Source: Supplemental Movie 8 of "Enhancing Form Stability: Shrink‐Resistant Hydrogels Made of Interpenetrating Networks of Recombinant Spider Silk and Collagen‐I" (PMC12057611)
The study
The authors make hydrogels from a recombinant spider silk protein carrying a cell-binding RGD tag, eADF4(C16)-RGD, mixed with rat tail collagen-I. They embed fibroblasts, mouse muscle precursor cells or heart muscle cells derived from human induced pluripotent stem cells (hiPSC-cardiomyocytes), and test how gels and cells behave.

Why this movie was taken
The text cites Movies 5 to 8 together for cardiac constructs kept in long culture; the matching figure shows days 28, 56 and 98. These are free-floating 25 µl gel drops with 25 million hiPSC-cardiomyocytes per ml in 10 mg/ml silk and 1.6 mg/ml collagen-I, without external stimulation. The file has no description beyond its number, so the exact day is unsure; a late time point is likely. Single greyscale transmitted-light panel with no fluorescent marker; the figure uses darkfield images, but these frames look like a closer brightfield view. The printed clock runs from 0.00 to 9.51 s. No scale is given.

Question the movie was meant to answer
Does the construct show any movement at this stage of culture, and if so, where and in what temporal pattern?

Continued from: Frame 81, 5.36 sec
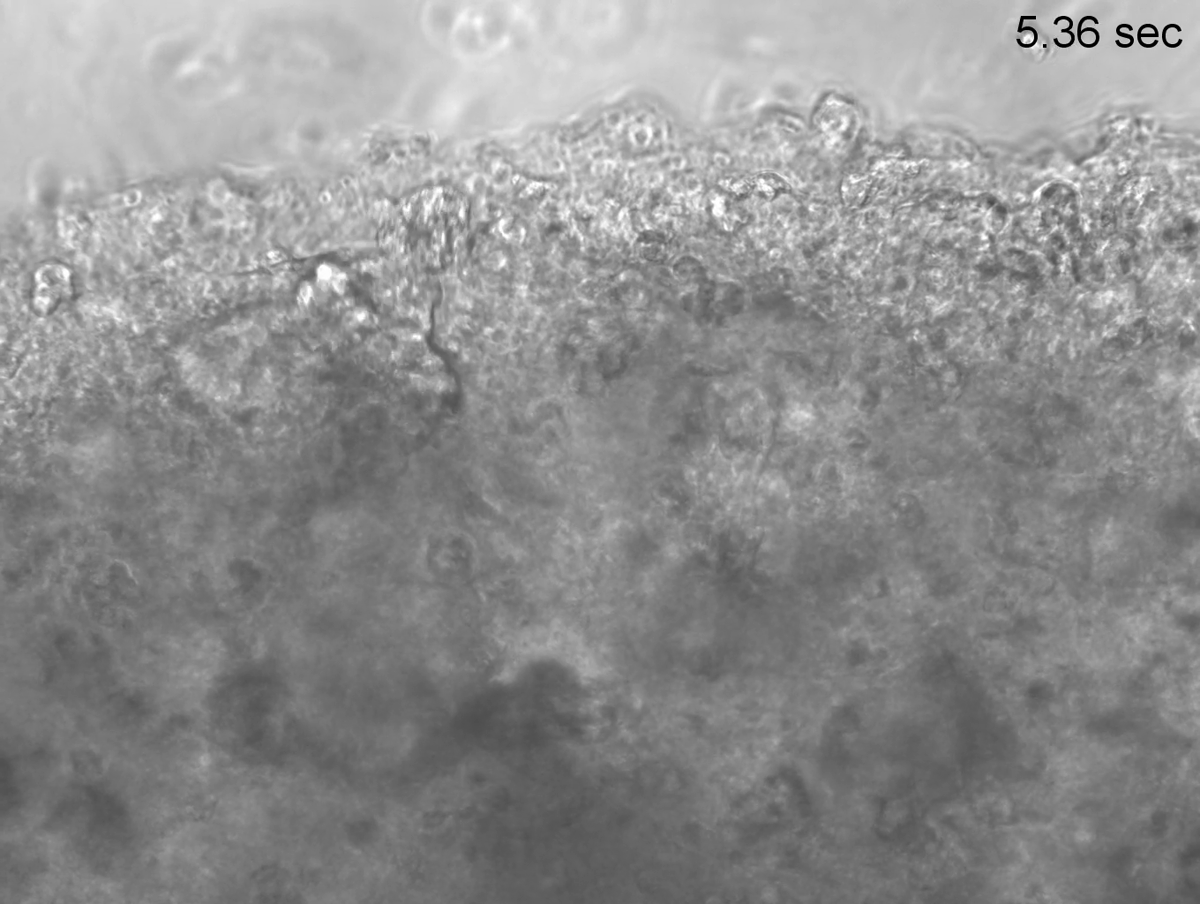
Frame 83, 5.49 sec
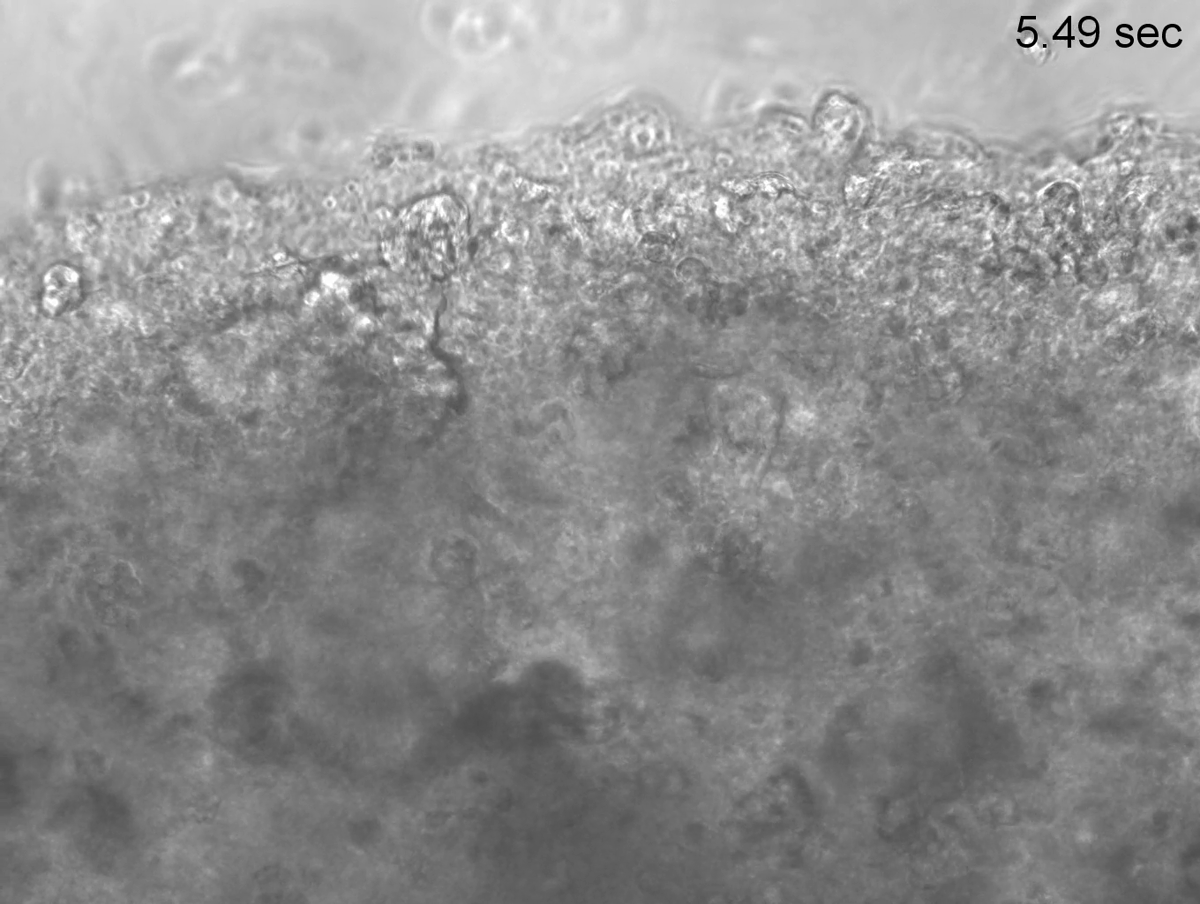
The cardiomyocytes driving this rim approach the peak of their second clearly resolved twitch: shortening near the cluster slows, while force still builds or spreads farther along the border. The cluster edges deeper, past four-fifths of its travel, and its outline sharpens by 5.49 s, whereas the lone rounded cell, less than two-thirds of the way, keeps sliding toward it without slowing. Nothing has recoiled, so calcium-activated crossbridges are probably still outpacing or balancing the gel's elastic pull.

The rise has the same order and directions as the 2.1 to 2.6 s beat. That repeatability fits the same cells being recruited by much the same route, although two beats are few.

The cluster moves inward while the lone cell moves mainly along the rim, so a delayed tow in one direction is too simple. Two contracting groups firing slightly apart, or one source pulling through an uneven gel, could both explain it. The large deep aggregates and the far rim also move, in the lone cell's direction and by similar amounts to each other, so part of the lone cell's path is a sideways shift of the whole drop.

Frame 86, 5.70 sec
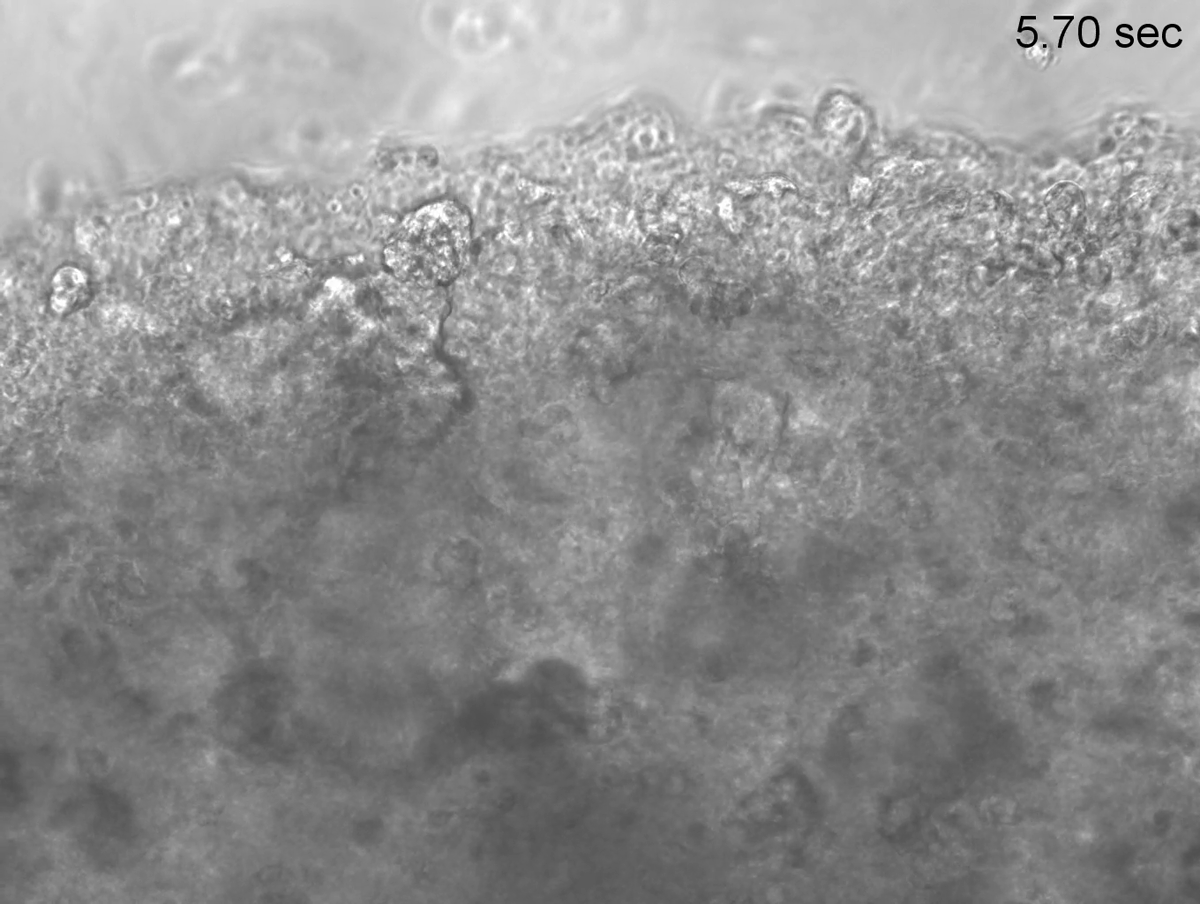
The cardiomyocytes reach the top of this twitch. The cluster covers the last sixth of its inward path, and its streaked granules turn crisp by about 5.63 s, so it was still moving at 5.49 s, more than its sharpened outline had suggested. The lone rounded cell has more left to do: it and the small cell at the strand's end slide through roughly the last third of their path toward the cluster, slowing but still moving slightly at 5.70 s. Nothing has recoiled.

Still-attached crossbridges are probably coming into balance with the elastic pull of the silk-collagen gel, even though calcium may already be falling. The lone cell's later finish could be viscous give in the matrix or late-recruited cells.

From onset to peak the twitch takes about half a second, the same as the previous beat. The far rim and the large deep aggregates also near their greatest displacement, about a fifth to a quarter of the cluster's. They have moved almost as one body, whereas the gel between the lone cell and the bright cells is shorter by about 4%, and that between the bright cells and the tissue below by about 7%. Active shortening therefore appears concentrated beneath the cluster.

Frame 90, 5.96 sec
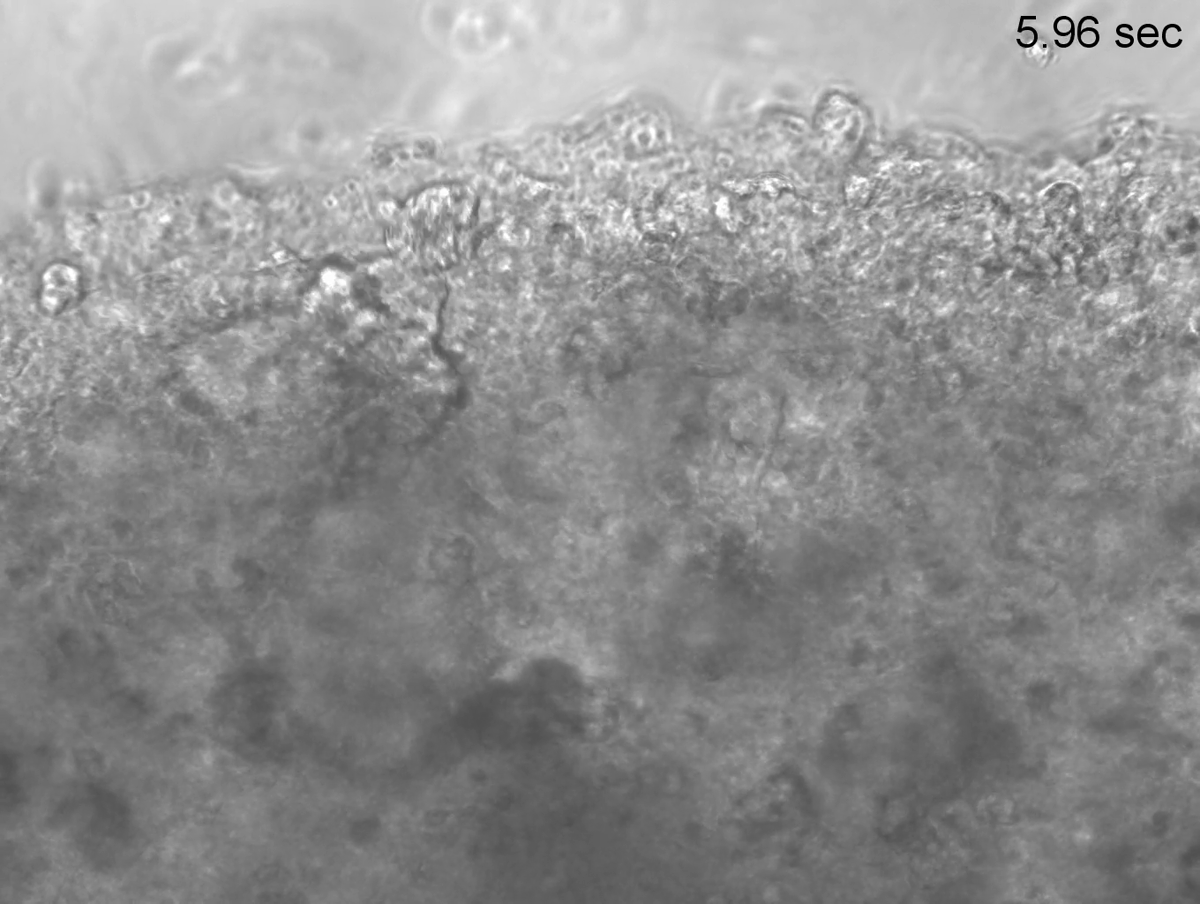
The cardiomyocytes now let go, and the gel begins to recoil. The contracted shape holds only until about 5.76 s. By 5.83 s the cluster smears outward at right angles to the rim and the lone rounded cell has just turned back along the rim; by 5.90 s both are clearly returning. By 5.96 s the cluster is about halfway out but still smeared, the strand is arching again and the fold below is reappearing, so relaxation is under way but unfinished. Calcium reuptake has probably lowered crossbridge force below the elastic pull of the silk-collagen gel.

Recoil starts about 0.6 s after onset, as in the previous beat, so contraction duration appears stable. The cluster leads the lone cell in release by no more than about one frame, much less clearly than in shortening, so the matrix and the myocytes let go almost together. The far rim and the large deep aggregates return in step, having given back roughly a third of their shift, which fits the whole drop sliding back as the local contraction ends.

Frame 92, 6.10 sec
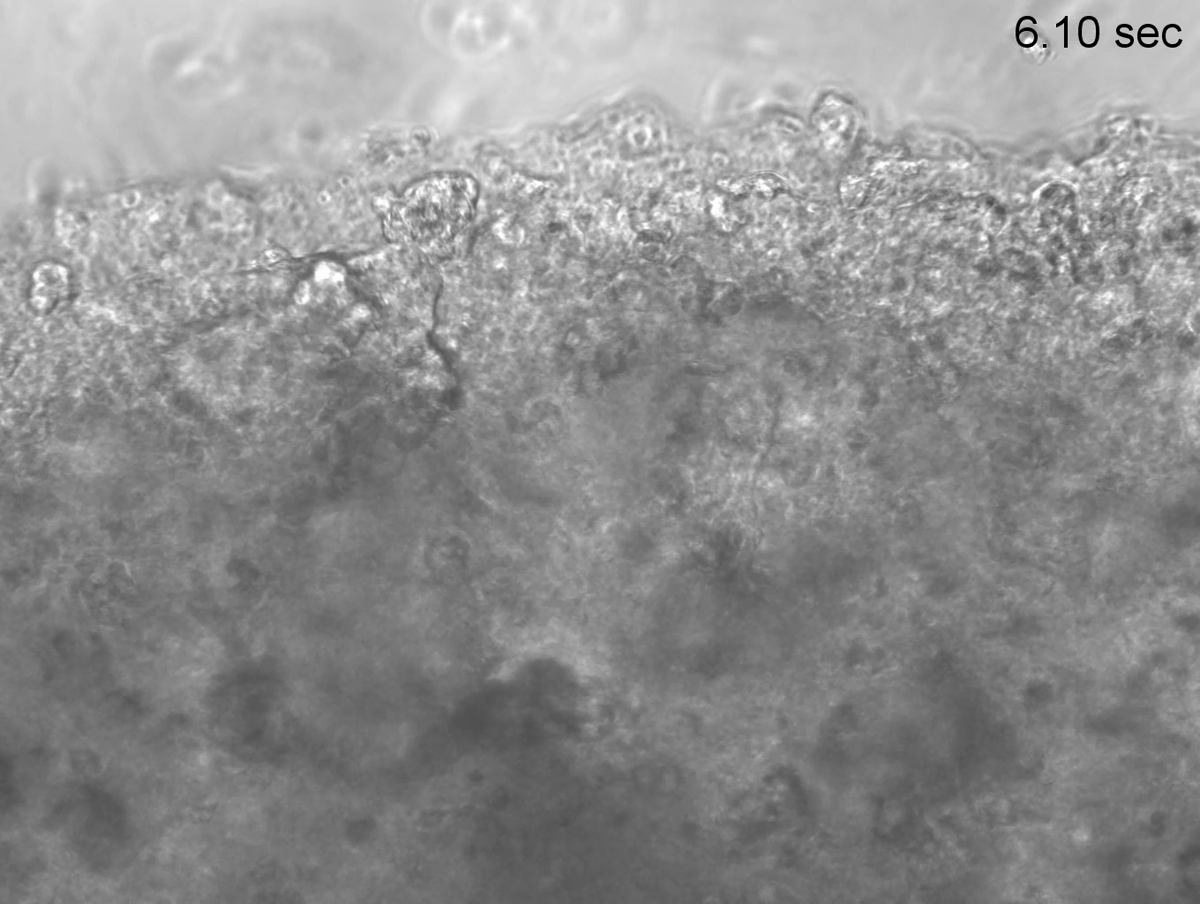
The cardiomyocytes are nearly relaxed, and the silk-collagen gel completes most of its recoil. The cluster inside the border, still smeared at 6.03 s, moves farther outward and is crisp by 6.10 s, so its speed has fallen sharply, with about a quarter of its displacement left. The strand beside it is arched again. The lone rounded cell is still sliding quickly away from the cluster along the rim and has given back a larger share of its path, so the late start it had in shortening does not carry over into release.

The main recoil has taken about 0.3 s, close to the previous beat, which suggests that calcium removal, crossbridge release and gel elasticity act together reproducibly. The cluster's slower last part could be viscous recovery of the locally compressed gel.

The far rim and the large deep aggregates lose nearly all their remaining sideways shift within the same 0.13 s. The drop as a whole therefore slides back quickly, and this shared movement is still carrying the lone cell.

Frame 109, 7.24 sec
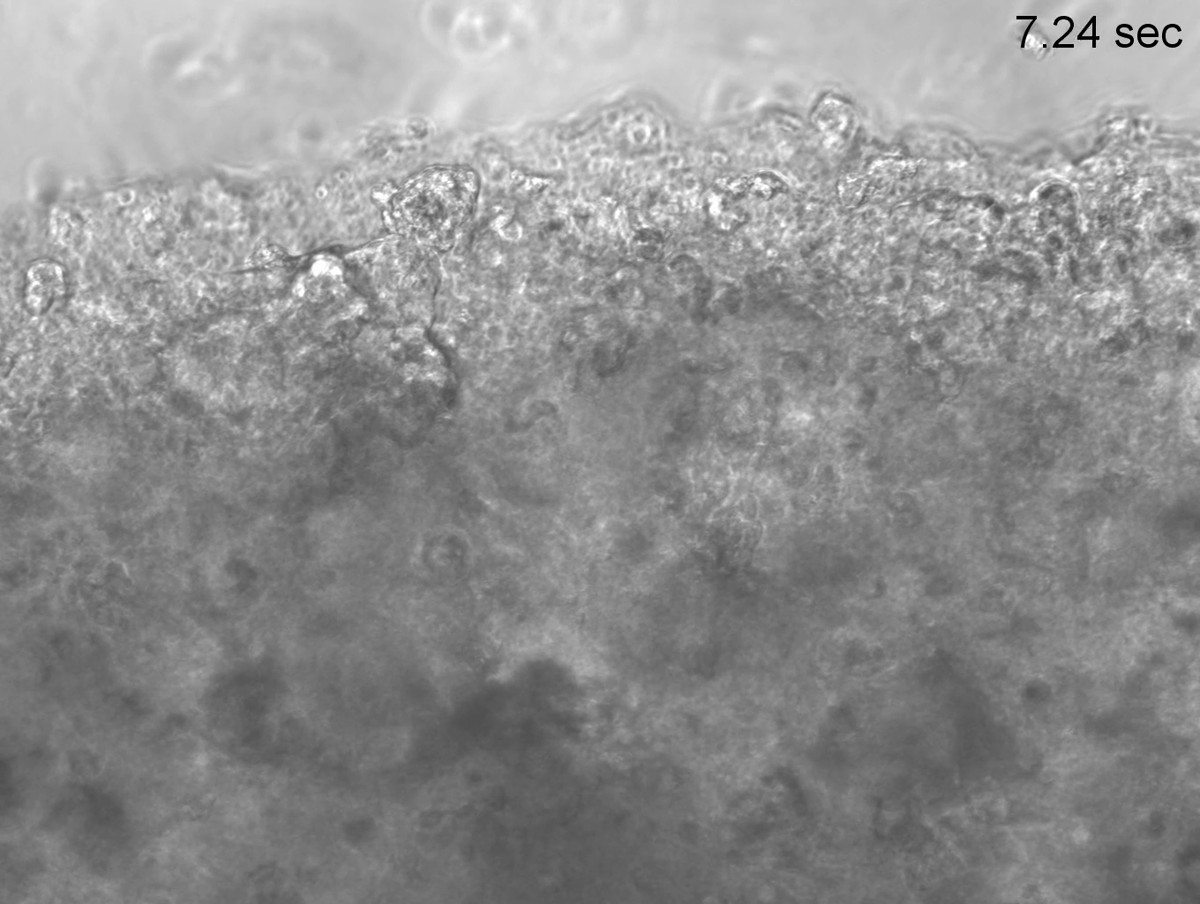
The cardiomyocytes return to diastole, and the drop swings slightly past its resting position before another quiet pause. Between 6.10 and about 6.40 s the far rim, the deep aggregates and the lone rounded cell all slide together beyond rest, away from the direction of the beat, by roughly a third of the far rim's beat excursion; they then drift back over about the next half second. No such overshoot followed the previous beat, and every part moves alike, so this is a shift of the whole drop and not a contraction. A free-floating drop could rock this way, but a small disturbance of the dish cannot be excluded.

Underneath that shift, the cluster eases outward in a slowing tail lasting about a second, as before, probably from viscous matrix recovery. Afterwards very little moves, while the strand stays arched and the fold below stands out.

The rim regains its earlier resting shape, so two full beats have deformed the gel without obvious lasting change. No site twitches on its own during the pause, which gives no sign of a second, independent rhythm in view, although weak or deep contractions could be hidden. About 2.1 s have passed since the last onset, still short of the previous 3.1 s interval.

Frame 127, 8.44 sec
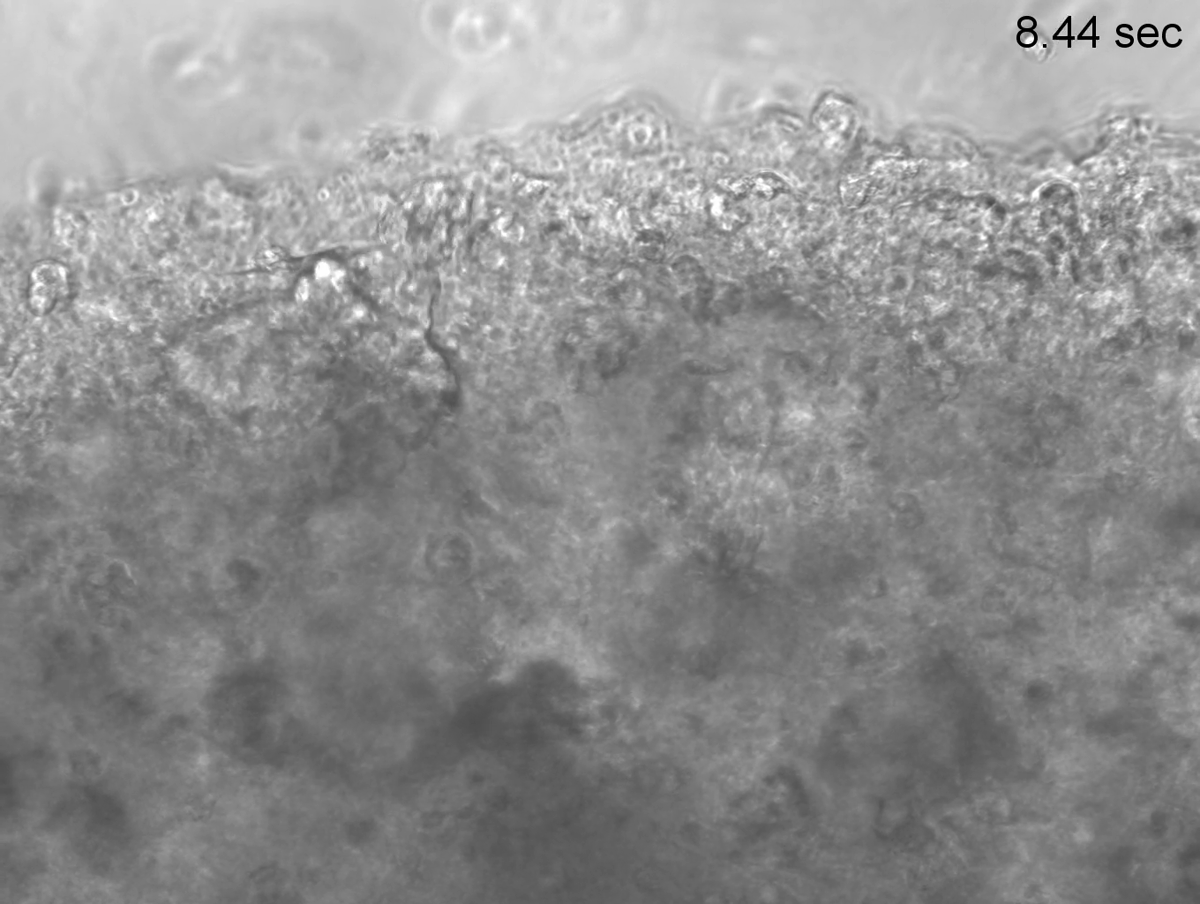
The cardiomyocytes fire a third clearly resolved beat after another long diastole. The rim rests through 8.24 s, with the cluster sharp and no site twitching alone. By 8.44 s the cluster is smeared at right angles to the rim and heading deeper, the bright cells beside the fold are blurring and the strand's link to the cluster is fading. The lone rounded cell has only just begun to slide toward the cluster, so shortening is still early and again leads at the cluster.

This onset follows the last by about 3.1 s, the same as the interval before. Two matching intervals suggest a fairly steady intrinsic pacemaker near 20 beats per minute, with the impulse reaching these cells each time. In pacemaker-like hiPSC-cardiomyocytes, beating slows with age in culture as the funny current activates at more negative voltages and more slowly (PMC8245366), so a slow rate would suit an old construct, though it does not date this one. The pacemaker itself remains unseen.

Far rim cells, the deep aggregates and a rounded cell deeper in the gel already shift slightly in the lone cell's direction, so the sideways movement of the drop begins along with the local contraction.

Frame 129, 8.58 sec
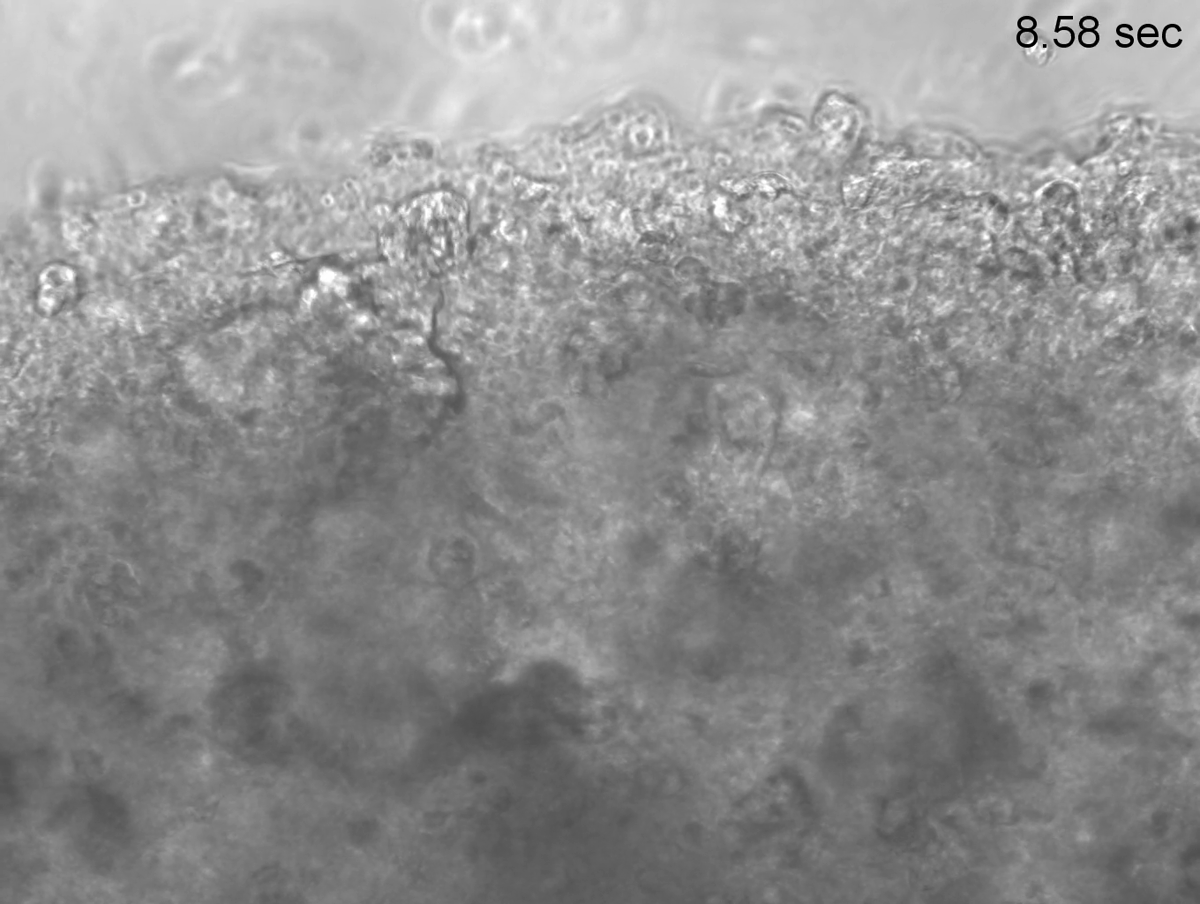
The cardiomyocytes keep shortening into the upper part of this third twitch, and nothing has recoiled. The cluster moves deeper, to about 70% of its travel, and its outline sharpens by 8.58 s, but its granules remain streaked, so it is still moving. The strand has pulled out of its arch into a straighter line and the fold below has faded. The lone rounded cell, about halfway along its path, slides toward the cluster in nearly equal steps, so force is probably still building or spreading along the border there.

This repeats the order and directions of both earlier beats, which supports a fixed set of contracting cells acting through the same silk-collagen path. With three beats alike, random recruitment of separate clusters becomes less likely, though matrix delay and later-activated myocytes still cannot be told apart.

The small cell at the strand's end, the far rim, the rounded cell deeper in the gel and the large deep aggregates all shift in the lone cell's direction. The far rim and deep aggregates move by similar, smaller amounts, again as if the drop were sliding as a body beneath the local contraction.

